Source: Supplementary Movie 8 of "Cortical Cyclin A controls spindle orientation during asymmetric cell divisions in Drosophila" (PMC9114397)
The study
The authors film sensory organ precursor (pI) cells dividing in the dorsal thorax epithelium (notum) of living Drosophila pupae, and test how the cell cycle protein Cyclin A, the Frizzled/Dishevelled planar cell polarity proteins and the orientation of division are related.

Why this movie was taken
It shows the polarity receptor Frizzled (Fz) in pI cells that are not mutant for dishevelled, as the reference for a companion movie in dsh1 mutants. Pupae are 16-17 h after puparium formation. Fz::GFP is expressed from the armadillo promoter (green); H2B::RFP (red) marks the nuclei/chromosomes of sensory cells. There are two panels of the same field: in the frames, the left is the green/red merge and the right is a single channel in grey, presumably Fz::GFP (the written legend gives the opposite sides). Posterior is to the right. No clock or scale bar is printed; the general methods give z-stacks with 1 µm steps every 3 min, but the interval is not stated for this movie.

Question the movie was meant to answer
Where is Fz in pI cells around the time of division, and does its distribution change over time?

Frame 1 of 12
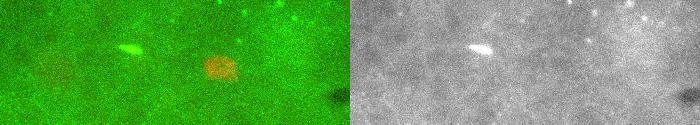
The system is a sensory organ precursor (pI cell) in the single-layered epithelium of the pupal notum. From other work, planar polarity sorts its proteins across the cell: Frizzled (Fz), a membrane receptor, recruits Dishevelled to the posterior apical cortex, while Van Gogh and Prickle gather anteriorly. This axis orients the mitotic spindle, so that division along the body axis gives an anterior pIIb and a posterior pIIa daughter, with Numb inherited by pIIb. This movie, with functional dishevelled, asks where Fz sits around that division, as the reference for dsh1 mutants.

At present one pI cell stands out by its H2B::RFP nucleus, a single, broad, fairly even body with no metaphase plate or separated chromatids. The cell has therefore not reached metaphase and is probably in G2 or early prophase, though the image is too noisy to judge early condensation. A much fainter nuclear signal further anterior may be another sensory cell, mostly out of focus.

Fz::GFP, expressed throughout the epithelium, appears here as a diffuse haze without clear cell outlines, and no posterior crescent can be made out beside the nucleus. That does not show Fz is unpolarised, since this plane may miss the apical junctions. The intense elongated body anterior to the nucleus, and the scattered bright dots, are not clearly cortical and could be aggregates, vesicles or autofluorescence.

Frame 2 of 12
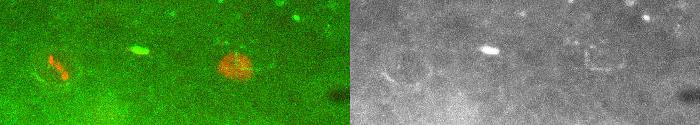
The anterior sensory cell, only a faint nuclear signal before, is now in metaphase: its H2B::RFP is packed into a narrow plate, confirming that it is a second dividing cell, very likely a pI. The plate lies obliquely, so the spindle, presumably perpendicular to it, would be tilted from the body axis but still carry one pole anteriorly and the other posteriorly. The posterior pI lags behind, with a single rounded nucleus.

Fz::GFP now traces thin cortical segments around the metaphase cell. The clearest arc is anterior, with a fainter one posterior. This does not contradict posterior Fz enrichment, because light microscopy cannot tell the pI's own membrane from its neighbour's, and Fz on the posterior side of the anterior neighbour could contribute. Around the later pI, a faint, partial outline extends posteriorly from the nucleus, possibly its apical contour. Better focus probably explains part of this appearance, so new recruitment of Fz cannot be claimed.

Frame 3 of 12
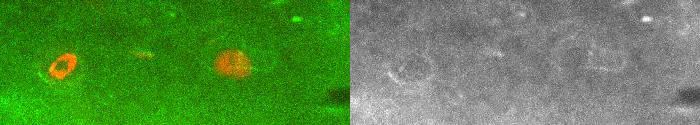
The anterior pI is most likely in early anaphase, its sister chromatid sets beginning to part. H2B::RFP, a narrow plate before, is now an oval ring with a hollow centre. The ring's long axis lies about 40° off the body axis, at right angles to the plate and so along the spindle that plate implied, and its two ends are brighter than its sides. That is expected when two sister sets move toward the poles with chromosome arms still trailing between them, and it needs no turning of the spindle. A ring of chromosomes seen face-on, as in prometaphase, is less likely after a compact plate. In other work on pI cells, Mud acting with Fz/Dishevelled at the posterior cortex, and with Pins at the anterior cortex, holds the spindle poles (PMC12084343); those forces are not visible here.

Fz::GFP keeps its brighter anterior arc around this cell, with weaker rim on the other sides, so chromosome separation starts without an obvious change at the cortex. The posterior pI remains undivided. Fz::GFP outlines a small polygon just behind its nucleus and, more faintly, a rounder contour around the nucleus. The polygon's anterior and posterior walls are about equally bright, so no posterior crescent is seen yet.

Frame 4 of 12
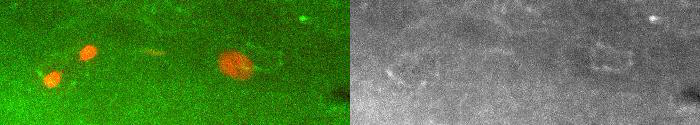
The anterior pI has passed through anaphase: H2B::RFP has resolved into two compact, well-separated chromatin masses, one anterior and one posterior, the future pIIb and pIIa by position. They lie about 37° off the body axis, along the long axis of the earlier ring and across the first plate, so the spindle seems to have held this axis since metaphase. The division is oblique but keeps its anterior-posterior order; in other work, 71% of wild-type pI cells divide within 30° of that axis (PMC12084343).

Fz::GFP still marks the anterior arc, now beside the anterior daughter, and a small spot lies on the contour between the daughters' levels. Whether that spot belongs to the pI, a new daughter interface or a neighbour is unclear.

The posterior pI remains undivided; its slightly mottled nucleus may hint at condensation. Fz::GFP outlines the polygon just behind that nucleus more sharply. It is probably the cell's apical contour, offset from the nucleus; pI cells are known to have a small apical area (PMC5769646). Its posterior wall is now about twice as bright as its anterior wall, where the two were equal before. This is a first, borderline sign of posterior Fz enrichment before mitosis; the sharpening itself could be focus.

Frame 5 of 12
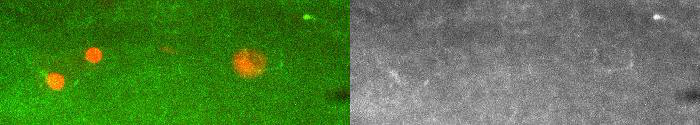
The anterior pI's division is in telophase: its two H2B::RFP masses have rounded up without moving further apart, so chromosome segregation is essentially over. They are still compact, suggesting nuclei are re-forming around chromatin that has yet to decondense. Their oblique anterior-posterior axis is almost unchanged. Fz::GFP keeps its arc anterior to the presumptive pIIb, and the spot beside the midzone persists, so it is a real structure, though still not proven to be a daughter interface.

The posterior pI's nucleus has become rounder and moved posteriorly relative to its surroundings, so that it now lies partly beneath the Fz::GFP contour previously offset from it. This could reflect nuclear repositioning as the cell rounds for mitosis, or movement in depth. Its H2B::RFP is uneven and hazier, compatible with prophase but not diagnostic. The contour's anterior wall has nearly faded, while its posterior wall stays bright, about three times as strong, and one adjoining side remains. Fz is therefore enriched posteriorly just before overt mitosis, as other work reports for pI cells before division (PMC2637423). The membrane of the neighbour behind cannot be separated from the pI's own, but planar polarity would place Van Gogh, not Fz, on that neighbour's facing side. Focus may have contributed to the anterior loss, so the steps by which Fz became asymmetric are not shown.

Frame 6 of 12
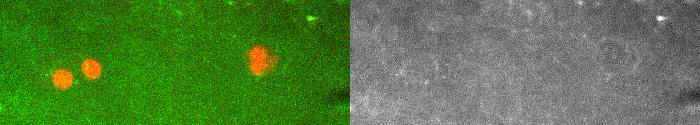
The anterior pI's daughters are leaving mitosis. Their H2B::RFP bodies have swollen slightly, as expected when nuclei re-form and chromatin decondenses. They have also drawn together by about a third, and their axis has turned from about 35° to about 20° off the body axis. In many cells nuclei recentre after anaphase as the spindle disassembles and the daughters flatten. That probably explains the approach, and the rotation may reflect daughter rearrangement, so the final nuclear alignment need not equal the division angle. The Fz::GFP arc beside presumptive pIIb has weakened to fragments; a faint spot remains between the nuclei, still not a proven daughter interface.

The posterior pI has now entered overt mitosis: its round nucleus has become a smaller, irregular chromatin mass, elongated across the body axis, with a dimmer posterior lobe. This fits prometaphase, or a plate still forming, and supports the earlier prophase suggestion. Fz::GFP now follows a faint, rounded contour, as expected once the cell rounds up. Its posterior arc is about twice as bright as the anterior side, so the posterior bias seen before mitosis appears to carry into mitotic entry, although the signal is weak.

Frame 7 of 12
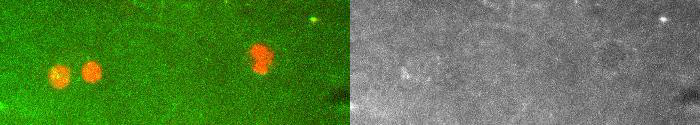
The anterior pI's daughters continue to rearrange after division. Their axis has turned from about 20° to under 10° off the body axis, with presumptive pIIb shifting anteriorly and presumptive pIIa moving sideways. The nuclei are also slightly further apart, so their earlier approach has not continued. The pair is thus nearly aligned despite an oblique anaphase, probably through nuclear recentring and cell-shape change.

Fz::GFP forms a small bright cluster over the anterior part of the pIIb nucleus. This is probably the anterior arc of earlier frames: that arc has been shifting gradually posteriorly, and the pIIb nucleus has now moved anteriorly beneath it. It is more likely apical membrane overlying the nucleus than newly recruited Fz. The spot between the daughters persists. Bleed-through from H2B::RFP is unlikely, since neither the sister nucleus nor the mitotic chromosomes show it.

The posterior pI remains in mitosis before anaphase. Its chromatin is a more compact, notched bar across the body axis, suggesting progress toward metaphase with a spindle roughly along that axis. Fz::GFP is reduced over the rounded cell body within a faint rim. The rim's posterior side is still somewhat brighter than its anterior side, but the difference is now within the noise.

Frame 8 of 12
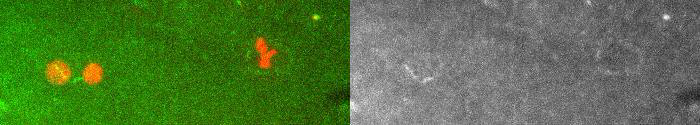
The posterior pI is still assembling its metaphase plate. Its H2B::RFP has condensed from a notched bar into a narrower Y: two parts lie roughly across the body axis, while an arm projects posteriorly. The arm probably contains chromosomes not yet aligned by spindle microtubules, so the chromatin was less close to metaphase than I suggested. A plate seen obliquely is possible, but there are no two separated sets, so no anaphase. Fz::GFP outlines this rounded cell in faint fragments that are about equally bright on its anterior and posterior sides, so the posterior bias seen at mitotic entry is no longer evident.

In the anterior pair, the presumptive pIIb nucleus is now larger and dimmer than its sister's, consistent with faster decondensation or a difference in depth. The Fz::GFP arc over it and the persistent spot between the daughters now join into one thin, bent line. This favours membrane, probably the apical contour of the pair, over vesicles. The part beside the gap may include the new pIIa-pIIb interface, but part overlies the pIIb nucleus, so its owner remains uncertain.

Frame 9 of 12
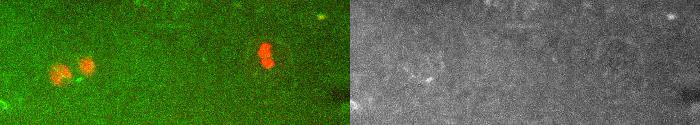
The posterior pI has gathered its chromosomes into a nearly complete metaphase plate. The arm that projected posteriorly in the last frame is gone, leaving a compact, two-lobed H2B::RFP bar across the body axis. This supports late congression by spindle microtubules and suggests a spindle close to the anterior-posterior axis. Fz::GFP traces a faint, nearly complete round contour around the plate, as expected for a rounded mitotic cell, but neither pole is convincingly enriched.

The anterior pair keeps shifting: its nuclei have drawn closer and their axis has tilted back to roughly 15-20°, so the near-alignment I described earlier was transient. Both nuclei are dimmer and the presumptive pIIb nucleus is patchy and notched, compatible with decondensing chromatin, nucleolar exclusion or a change in depth. The Fz::GFP line over pIIb has broken into weak dots, while a short bright segment remains beside the gap between the nuclei. Its persistence favours a stable junction, perhaps the pIIa-pIIb interface, but cannot establish new Fz recruitment.

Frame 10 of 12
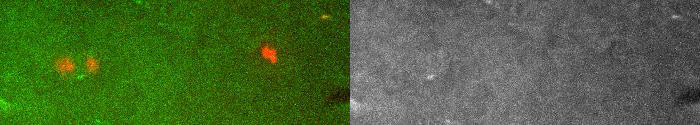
The posterior pI remains in mitosis before anaphase, with no separated chromatid sets. Its H2B::RFP has changed from a two-lobed bar across the body axis to a shorter, irregular mass running obliquely. The metaphase plate, and presumably the spindle with it, has probably turned or tilted. Cortical pulling on astral microtubules could do this, but late chromosome movement within an unfinished plate would look similar, so my earlier estimate of the spindle axis was provisional.

In the anterior pair, the nuclei are again almost aligned with the body axis at similar spacing. Because this angle has swung back and forth, it looks more like nuclear jostling than directed realignment. Their H2B::RFP is fainter and more diffuse, consistent with continuing decondensation, or with focus or bleaching.

The short Fz::GFP segment stays near the gap between the daughters although their nuclei shifted, again favouring a membrane structure. The rounded pI's contour is lost in the noise, probably through focus, so loss of cortical Fz cannot be inferred.

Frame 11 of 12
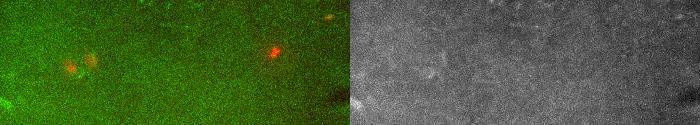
The posterior pI shows no separated sister sets yet, so its division is at late metaphase or the very start of anaphase. H2B::RFP remains one mass, now smaller and dimmer, and its long axis lies across the oblique plate of the last frame, that is, along the spindle which that plate implied. Early separation of sister sets would elongate chromatin this way, as in the first pI, but that cell's early anaphase figure was about twice as long. Because the mass has lost about half its signal, part of the chromatin may simply lie out of focus. Its small posterior shift is about what the tissue as a whole drifts. No Fz::GFP crescent is resolved at either pole.

In the anterior pair, the nuclei have drawn closer and their axis has swung to roughly 20° off the body axis, consistent with continued jostling. Presumptive pIIb is now the more compact, brighter nucleus and pIIa the larger, dimmer one, reversing their earlier difference. That weakens my suggestion of faster decondensation in pIIb and favours differences in depth. The Fz::GFP segment persists beside the gap, with a faint line now also near pIIa. These may be parts of one apical contour, so Fz enrichment in either daughter is not shown.

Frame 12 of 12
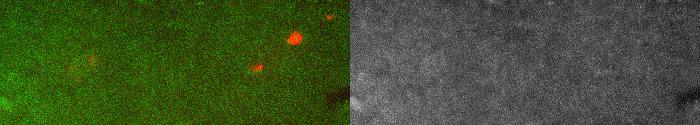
The posterior pI has now segregated its chromosomes. Its single H2B::RFP mass has become two well-separated bodies, on either side of where it lay, so this is late anaphase or telophase. The anterior body is the presumptive pIIb and the posterior one the presumptive pIIa, their axis about 38° off the body axis. Like the first pI, this cell divided obliquely while keeping anterior-posterior order. The sets parted along the axis implied by the oblique plate two frames ago, not by the straighter plate before it, so the spindle had probably turned onto its final axis before anaphase. The posterior chromatin looks larger and brighter, probably because the sisters lie at different depths; in other work, the pI spindle is tilted toward its anterior, basal pole, with its posterior pole more apical (PMC11240559, PMC12084343).

In the older pair, both nuclei have faded, and the Fz::GFP segment beside them is lost in the noise, so its removal cannot be inferred. No Fz::GFP crescent is resolved around the new daughters. Fz was brighter on the posterior side of this pI around mitotic entry, but the signal is now too weak to say which daughter inherits it.

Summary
Planar polarity gives each pI an anterior-posterior axis. In other work, Fz and Dishevelled act posteriorly and help orient the spindle, so that pIIb forms anteriorly and pIIa posteriorly. No clock or interval is given, so I use frame numbers. Two pI cells divided out of step. The anterior one was in metaphase at frame 2 and probably early anaphase at frame 3; its chromatids were well separated by frame 4. Its daughters re-formed nuclei during frames 5-7, and these jostled without settling on one axis. The posterior pI was undivided through frame 4, possibly in prophase at frame 5 and overtly mitotic at frame 6. It gathered its chromosomes into a plate by frame 9, which had turned or tilted by frame 10; its sister sets were apart in frame 12, with anaphase onset around frame 11. Both divisions were oblique, about 37° from the body axis, but kept anterior-posterior order. Fz::GFP appeared as faint, intermittent contours, and the signal dimmed by the end, probably through focus or bleaching.

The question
Fz::GFP lies at or near the cortex, and in the one pI seen before mitosis it becomes brighter posteriorly. It outlined a small, probably apical polygon whose anterior and posterior walls were equally bright in frame 3. The posterior wall was about twice as bright in frame 4 (borderline) and three times in frame 5, and the rounded cell's posterior rim was still about twice as bright as the anterior side in frame 6. By frames 8-9 the rim was balanced, and later it was lost in noise. This agrees with posterior Fz reported in pI cells before division (PMC2637423). The rise and loss rest on one cell, a weak signal and changing focus, so active redistribution is not shown. Around the first pI, already in metaphase when first resolved, the clearest arc was anterior and could belong to the neighbour's posterior membrane. That arc persisted, drifting over pIIb, to frames 7-8, and a spot present from frame 4 to frame 11 may mark the daughters' interface.

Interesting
First, both divisions tilted the same way, with the posterior chromatid set displaced to the same side, and both fall outside the 30° within which 71% of wild-type pI cells divide (PMC12084343). Local polarity may be tilted from the nominal body axis, rather than spindles being loosely aligned. Confidence is low with two cells; measure many divisions against Fz or Van Gogh polarity in the same cells.

Second, the second pI's nucleus lay anterior to its apparent apical contour in frames 2-4, then came to lie largely beneath it during frames 5-7. The cell body may recentre under its apical domain as it rounds. Confidence is moderate for the shift, low for the cause; image full depth with a membrane marker and perturb actomyosin or microtubules.

Third, the first pair's nuclear axis fell from about 37° to near 0° by frame 8, then varied between about 2° and 20° through frame 11. Nuclear position may therefore be a poor record of division angle. Confidence is moderate for the movement, low for the mechanism; track nuclei together with daughter outlines and the new junction, with spindle poles marking the original axis.

